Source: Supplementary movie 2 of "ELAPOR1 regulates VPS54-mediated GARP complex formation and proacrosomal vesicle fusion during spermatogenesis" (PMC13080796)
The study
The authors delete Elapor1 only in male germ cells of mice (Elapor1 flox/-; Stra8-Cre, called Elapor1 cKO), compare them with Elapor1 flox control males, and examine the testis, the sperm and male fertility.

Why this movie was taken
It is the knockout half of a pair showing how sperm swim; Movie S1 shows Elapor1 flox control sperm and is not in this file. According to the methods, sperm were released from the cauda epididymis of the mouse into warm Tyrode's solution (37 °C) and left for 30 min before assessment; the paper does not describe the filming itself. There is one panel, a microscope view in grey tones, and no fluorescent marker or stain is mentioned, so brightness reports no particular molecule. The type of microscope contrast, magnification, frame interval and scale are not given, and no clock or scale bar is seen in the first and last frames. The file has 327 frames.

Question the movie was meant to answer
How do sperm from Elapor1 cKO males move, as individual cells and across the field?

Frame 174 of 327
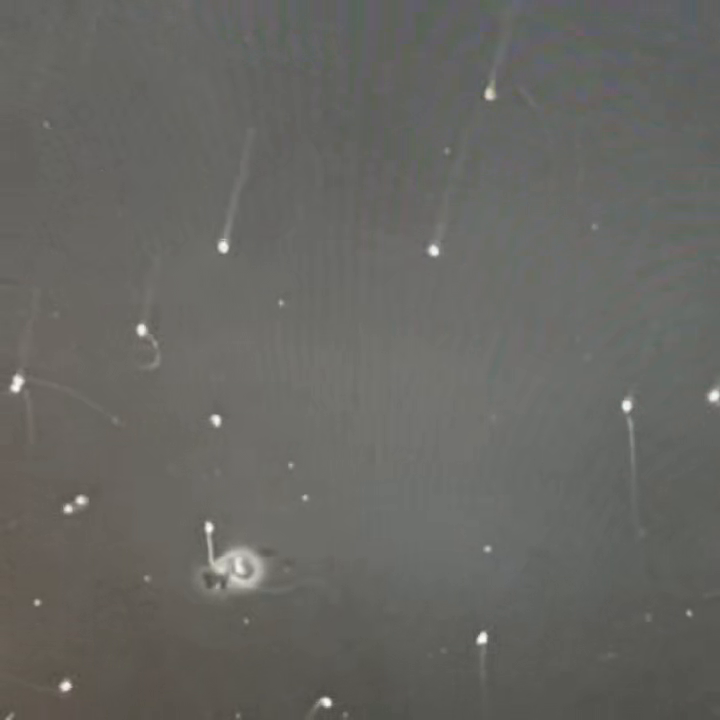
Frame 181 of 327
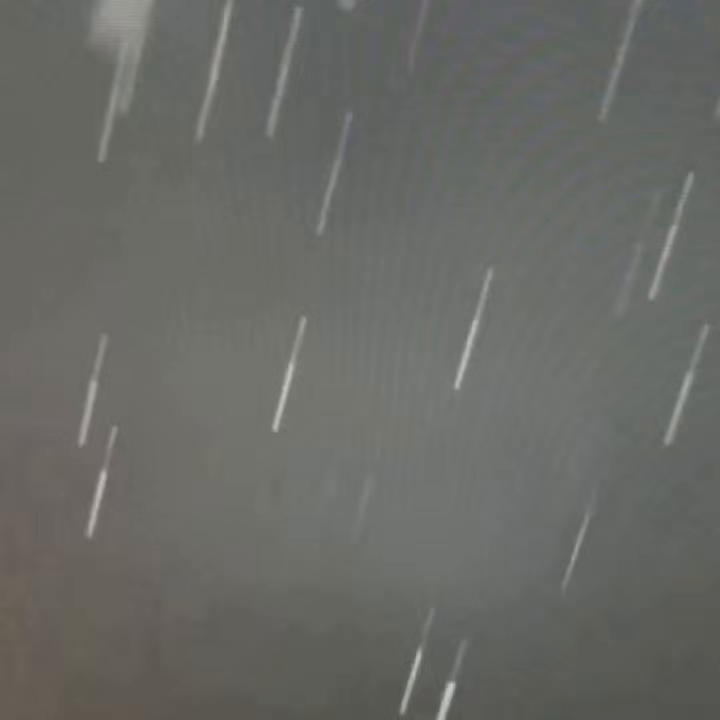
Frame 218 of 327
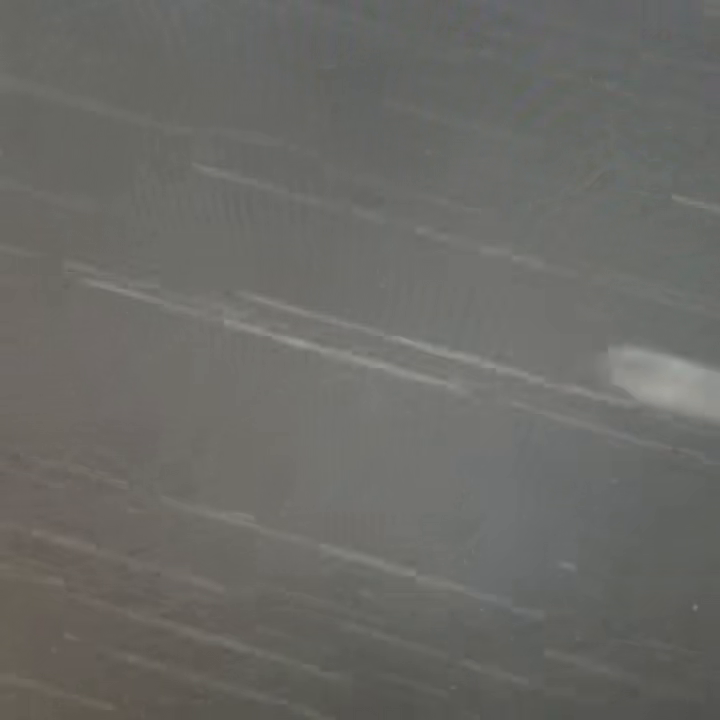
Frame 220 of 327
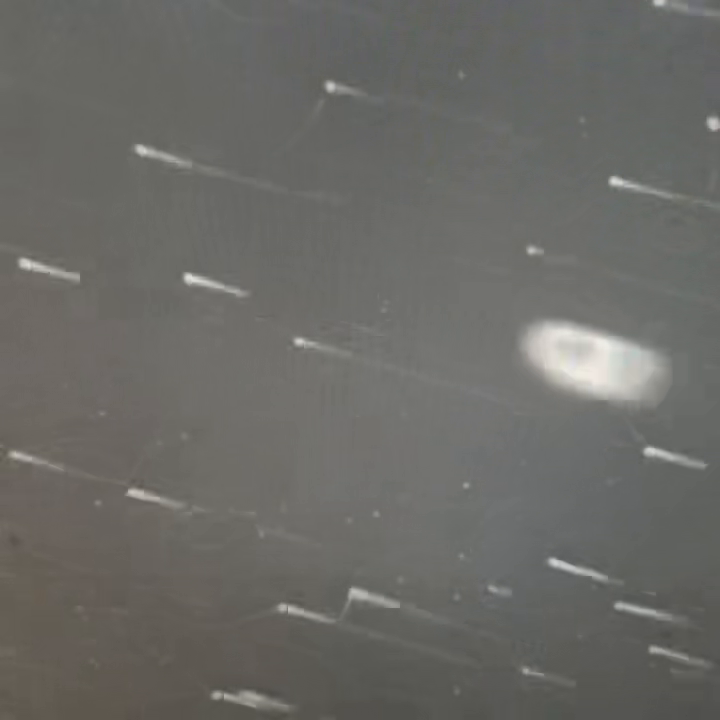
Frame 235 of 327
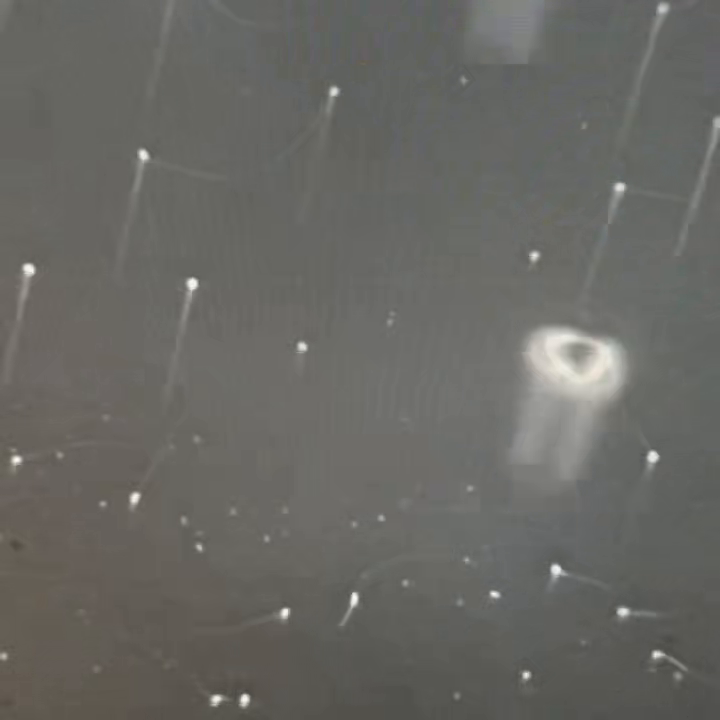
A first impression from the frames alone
A probable headless flagellum: a bright rod with no head, kinked where it meets the thinner tail. Seen: the free end of this tail is a bright, narrow, straight rod with no rounded head, although neighbouring heads are compact and bright in the same view. The rod joins a thinner curved tail at a distinct angle, and that tail runs into the clump. The rod is about as long as the bright proximal segments of intact cells. Inference: it could be a midpiece whose head has been lost, kinked at the annulus. That would raise a head-tail coupling defect as well as immotility. An edge-on or out-of-focus head, or breakage during sperm release, could give the same picture. Earlier notes described the clump but not the missing head.

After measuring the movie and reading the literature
A headless sperm tail, also seen in controls
One sperm tail in the knockout movie ends in a bare rod with no visible head, but three similar headless rods lie in one field of the control movie, so these movies give no evidence that losing Elapor1 loosens sperm heads.

What cannot be tested comes first. Neither movie has a DNA stain, a focus series, a scale or replicate males, so loss of a head, its cause, and any genotype difference in rate are untested here.

What is seen is clear. In frames 187-212 of the knockout movie one sperm tail, caught in debris, ends in a straight bright rod with no rounded head. It is rigid and motionless through 30 frames of drift, with a fixed bend of 18 degrees. It is about 37 px long and 4-4.5 px wide nearly to its tip, where the signal drops to background; intact knockout heads are 7-8 px wide and far brighter, while midpieces have the rod's width. A dim notch separates it from the tail, where an annulus would be. A bare midpiece is the natural inference. A tilted or out-of-focus head remains possible, about 20%, though the tip is sharp.

The suggested meaning, a head-tail coupling defect, is not supported. I counted 1 clear headless rod in the knockout movie, among 8 still patches with two overlapping, and 3 in one of the control movie's 4 still fields (frames 156-168). The control rods are 39-44 px long, stable and without a bulb at the free end. The match is not perfect: control rod 1 carries a bulge at its tail end that could be a folded head instead of a droplet, rod 2 has a faint tail, and rod 3 has a blurred tip. The other three control fields gave no clear case. These counts lean against enrichment but are too small, and my detector too blind to dim rods, to exclude a modest rise.

The paper's text, as searched, reports no headless tails. Its Giemsa and DIC panels show headed knockout sperm, and epididymal sections cannot decide. One MitoTracker inset has a red drumstick without obvious nuclear stain, a weak lead. An earlier knockout of the same gene reported round heads, poor motility and mitochondrial disorder, with no headless tails in the part I read.

Such objects are known background: 10.3% of control cauda sperm were acephalic in the Ccdc188 study, against about 100% in that mutant, and ageing or sonication separates wild-type heads. The best account of this one cell is an ordinary headless flagellum (about 70%); an Elapor1-dependent coupling defect is about 4%. It should not be used to explain the immotility, which the authors attribute to disordered mitochondria.

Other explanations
(a) Head present but edge-on, tilted or out of focus, about 20%. For: no focus series; other cKO heads and midpieces lie at different focal depths. Against: the rod is sharp to the tip, falls to background within about 6 px, no halo. (b) Elapor1-dependent head-tail coupling defect, about 4%. For: deformed heads and disturbed manchette are reported. Against: 1 clear case in the cKO movie versus 3 in the control; cKO sperm drawn in Figs 2D and S2C are headed. The test needed, DNA-stained counts in both genotypes, cannot be run on these files. (c) Local breakage at the clump, or a non-sperm fragment, about 6%. Against: junction dip and rod/tail proportions fit a midpiece and principal piece; the clump holds the tail, not the rod. The kink is not diagnostic: control bends were judged only by eye.

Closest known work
Nearest: PMC11736427 (opened in passages), Ccdc188 knockout: acephalic sperm 99.3-100%, control testis/caput/cauda 11.3/13.0/10.3%. Same: headless flagella occur in normal cauda sperm. Differs: stained counts, other gene. Nothing is left as new beyond one unstained example in an Elapor1 cKO preparation. PMC10483240 (opened), the same gene (Inceptor/Elapor1) full knockout: infertile, round heads, poor motility, mitochondrial disorder; no headless-tail report in the part read. PMC6776547: Odf2+/- neck-midpiece separation; wild-type separation after ageing or sonication. PMC5634783: Sun5-null 'round-headed' sperm proved headless tails, so globozoospermia-like sperm deserve a DNA check. PMC8363609: Centlein null decapitated tails. PMC4612502: Vps54 wobbler review, nothing useful in passages returned.

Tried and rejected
Motion smear, splice or compression as the source of the rod: rejected. Knockout specificity: not upheld, control frames 156-168. Control rod in frames 1-130: fades to its free end with faint signal beyond, left uncounted. Control rod in frames 186-198: small blob at one end, left uncounted. Thin-rod detector: over 9 cKO stills it returned this rod and one headed sperm on the white clump (frame 323; head visible); in the control it found 2 to 4 hits per still at most including attached midpieces and found rod 1 but not rods 2 and 3, so it misses dim rods and cannot give rates. By the same token dim headless rods in the cKO movie could be missed. Profile lines 'CT intact f194' (missed the cell) and the automatic length of 'KO intact f300' (head only) were not used. The printed half-maximum extent of the cKO rod (49 px) includes the tail beyond the dip; 37-38 px is the rod itself.

